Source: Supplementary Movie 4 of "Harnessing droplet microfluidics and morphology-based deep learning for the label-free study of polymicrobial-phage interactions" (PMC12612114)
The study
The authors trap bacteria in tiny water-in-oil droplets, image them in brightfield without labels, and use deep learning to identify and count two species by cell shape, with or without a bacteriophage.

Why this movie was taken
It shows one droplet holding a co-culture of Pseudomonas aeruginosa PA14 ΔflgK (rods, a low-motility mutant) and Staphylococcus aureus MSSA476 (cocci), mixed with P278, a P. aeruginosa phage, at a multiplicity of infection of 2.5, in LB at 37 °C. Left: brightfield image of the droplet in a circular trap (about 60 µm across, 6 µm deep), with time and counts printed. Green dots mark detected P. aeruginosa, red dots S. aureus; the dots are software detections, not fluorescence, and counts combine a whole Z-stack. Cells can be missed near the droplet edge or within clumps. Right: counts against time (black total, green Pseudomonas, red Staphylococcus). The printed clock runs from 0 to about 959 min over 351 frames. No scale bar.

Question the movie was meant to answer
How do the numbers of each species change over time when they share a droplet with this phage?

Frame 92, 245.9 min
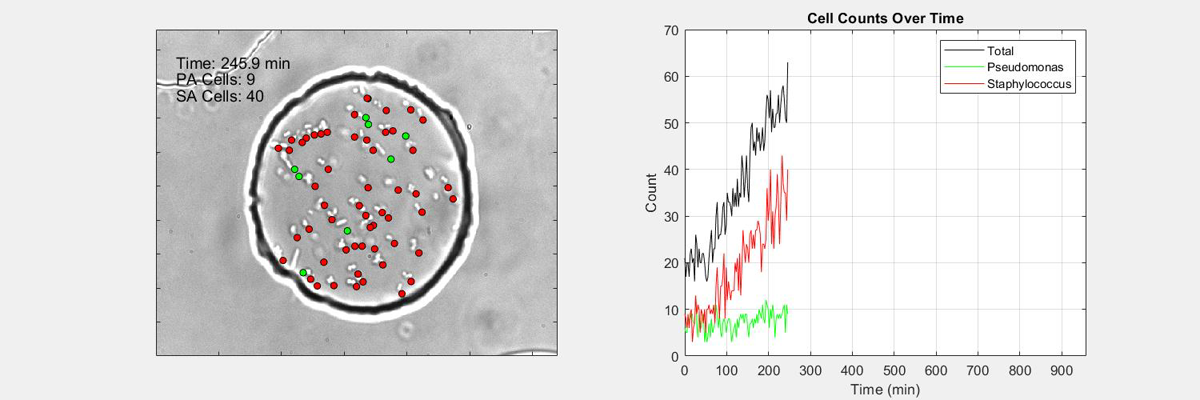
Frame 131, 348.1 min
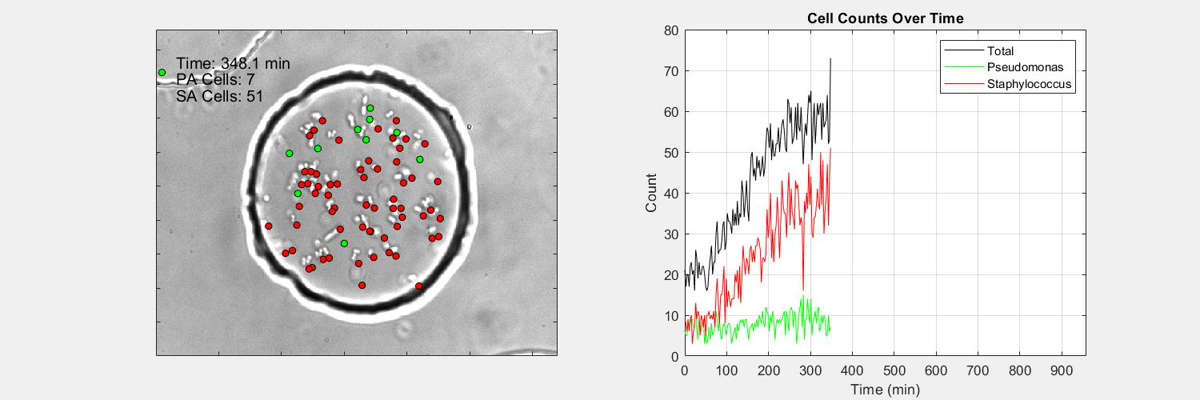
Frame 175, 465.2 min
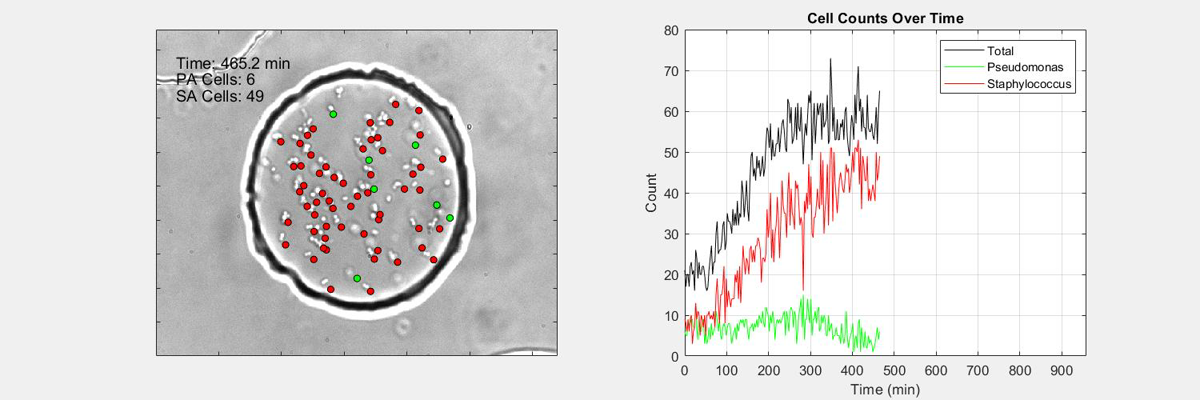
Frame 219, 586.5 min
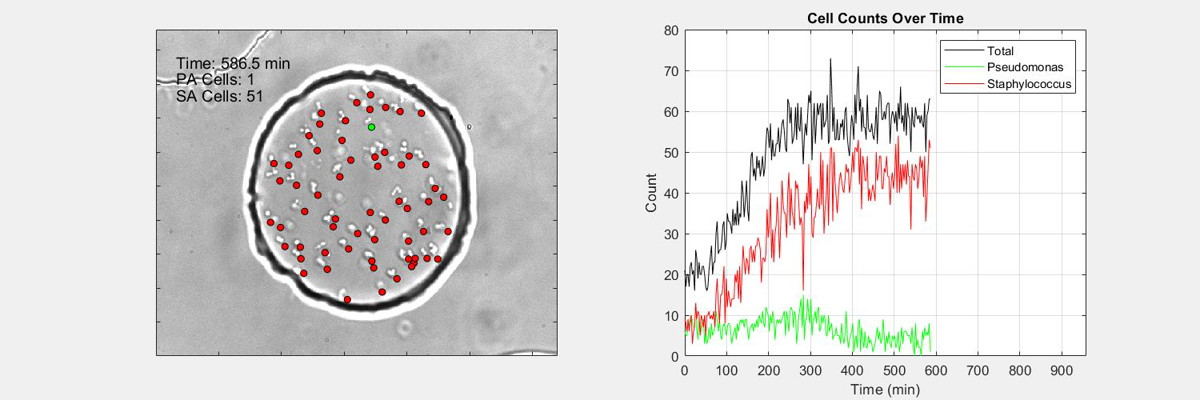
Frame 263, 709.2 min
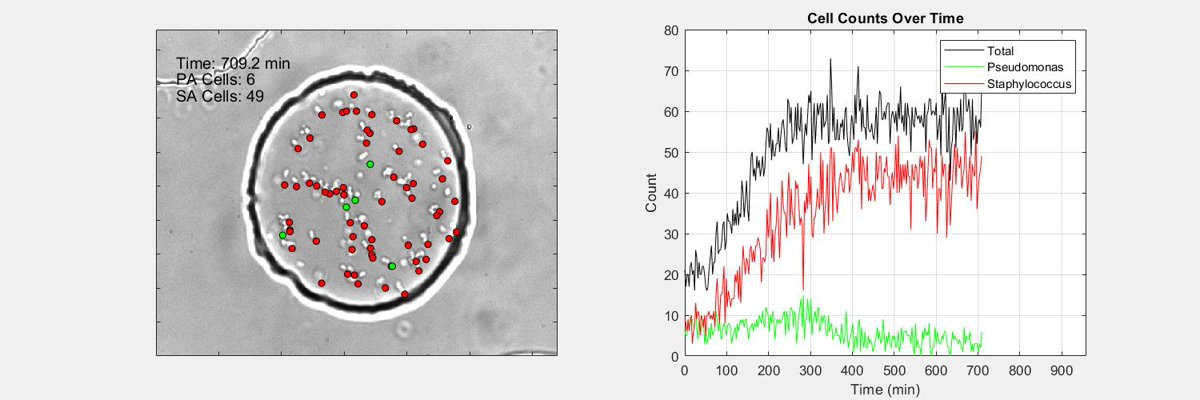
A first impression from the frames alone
The late rod count looks like a false-positive floor that scales with S. aureus, which would turn the flat or slightly rising rod curve into an earlier decline. Seen: after about 400 min the rod count averages about 4–5 while roughly 45–50 cocci are counted, and most bodies so marked are the size of coccal pairs. The rod curve also rises slightly, from about 6–8 near 100 min to about 10–11 near 300 min, as the cocci multiply. Inference: if nearly all late rod calls are wrong, about 8–10% of coccal bodies are called rods. At that rate about 3–4 of the 10 rods near 300 min would be cocci. True rods would then have been flat or falling throughout, and phage suppression would begin earlier and be stronger than the plot suggests. The error rate may differ between growing and stationary cocci.

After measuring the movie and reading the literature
Late "rods" look like misread pairs of cocci
In this one phage-treated droplet, none of 30 late bodies that the software called Pseudomonas rods looked like a clear rod, so the last few counted rods are probably mostly misread Staphylococcus, but the start of the rods' collapse at about 5.5 hours hardly changes on the published counts.

The question is whether the few rods counted late in this droplet are rods, and whether correcting for them changes when the phage took hold. The test that would settle it, the two-species detector on S. aureus-only droplets, could not be run, so the false-rod rate is assumed.

The observation holds. After 420 min the printed Pseudomonas count averages 4.15 against 45.6 Staphylococcus. In a shuffled, colour-masked sample, 15/30 early and 13/30 mid-movie green bodies were clear rods, against 0/30 late green and 0/30 late red. Zero of 30 still allows up to about 10% rods, and crowding made masking imperfect. Isolated green bodies shorten from a median of 10.6-11.2 px to about 8 px, near the 7 px of late red bodies. Long rods are visible in frames 95, 125 and 135, and I saw none in 200, 230 or 300.

The interpretation holds only in part. If the late ratio, 9.1%, is the false-rod rate, subtracting it turns the early rise of 1.14 cells per 100 min into 0.11, with an interval spanning zero: about six rods, flat. About three of ten rods near 300 min go, as the first reader estimated. The end falls to zero by construction. The onset stays at 320-330 min. So the correction makes suppression deeper, not earlier, on the counts the paper plots. The dot overlay, which includes calls that the counts omit, does give an earlier, gradual decline after correction, so an earlier start is not excluded.

Several results go against a simple proportional error. Late counts of the two species are uncorrelated. Late green bodies are at least 9 px long more often than red ones, about 18/62 against 80/461. Of nine published droplets, three cocci-rich ones, including this one, settle near 8-10%, three end below and three above. The rods-only movie S3 keeps one to five calls without any cocci, though with another detector, and its rods before most of the lysis also measure only 8.0 px, so length alone does not identify cocci.

The source paper plots this droplet (Supp. Fig. 12, drop 7) and reads the residual as low-level Pseudomonas. It concedes false positives and debris calls, but in the parts read I found no false-rod rate; S. aureus-only droplets were analysed with an S. aureus-only model.

This is most likely a measurement artefact in one droplet: 'kept low' may mean 'nearly cleared' here. It should not be extended to the other droplets without the missing control.

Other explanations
1. Real P. aeruginosa survivors, short or starved, as most late calls: about 15%. For: the authors say residual intact-looking cells occur and may be non-viable; late green bodies are about 1 px longer than red. Against: 0/30 clear rods. A true minority of up to about 10% of late calls is not excluded.

2. Ghosts, debris or round spheroplast-like remnants called PA: about 15% as the main source. For: S3 has no cocci yet keeps about 1-5 calls on small specks and faint bodies, and the authors concede debris calls; 7 of 30 late bodies were not visible in the shown plane. Against: most visible late bodies in S4 are bright pairs like the cocci; S3 used the PA-only model.

3. A floor that does not scale with cocci (orthogonal to 1 and 2): about 40%. For: late r=0.04; drop 1 reaches about 0 with 9-10 cocci, where 9% predicts 0.9; drops 2 (about 0.3 of 14) and 5 (about 1.2 of 22) fall below 9%; drops 3, 4 and 9 end at about 14%, 16% and 32%, though those may hold real rods. Against: drops 6, 7 and 8, with about 50-63 cocci, end near 8-10% (read by eye).

4. Real rod growth balanced against lysis before 320 min: not excluded. Reverse error is likely too: 44% of early red bodies are at least 9 px, so some early rods were probably called SA, which would make the true early count higher.

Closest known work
PMC12612114 (source paper; the only paper opened) is the nearest known. Same: concedes false positives, misclassification and PA debris calls. What is left as new: the late PA calls of this droplet look like cocci (0/30 rods), and a proportional correction would flatten the early rise without moving the onset.
From abstract openings only, not opened: PMC10356889 (automated micronucleus scoring; measures false-detection rates and corrects counts; human cells); PMC13107271 (false positives biasing wildlife activity curves); PMC7291191 (phage cocktails on mixed P. aeruginosa and S. aureus, fluorescent labels, bulk cultures); PMC8426923 (single-cell fluorescence imaging of the two species on surfaces, no phage).
Three searches found no paper measuring this detector's false-rod rate; that is a limited search.

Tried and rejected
First droplet mask failed and found no bodies; a second with a strict threshold found almost no rods even where they were visible, so its counts were discarded. A run with parallel workers returned nothing and was redone serially; frames 326-351 were not segmented. S3 body lengths (median 8.0 px, n=85) go against using length alone: rods before most of the lysis in that movie measured as short as late green bodies here, so length by itself cannot prove that the late bodies are cocci. Frame-to-frame coupling of late PA to late SA: r=0.04, no support. Lag check: printed counts and dots match best at lag 0 (r=0.79 PA, 0.96 SA), so their mismatch is not a frame offset. PA+SA lies below the plotted total by about 7-12 cells; cause unknown. The curve read from the plot was contaminated by the legend at 600-720 min and was replaced by the printed counts.

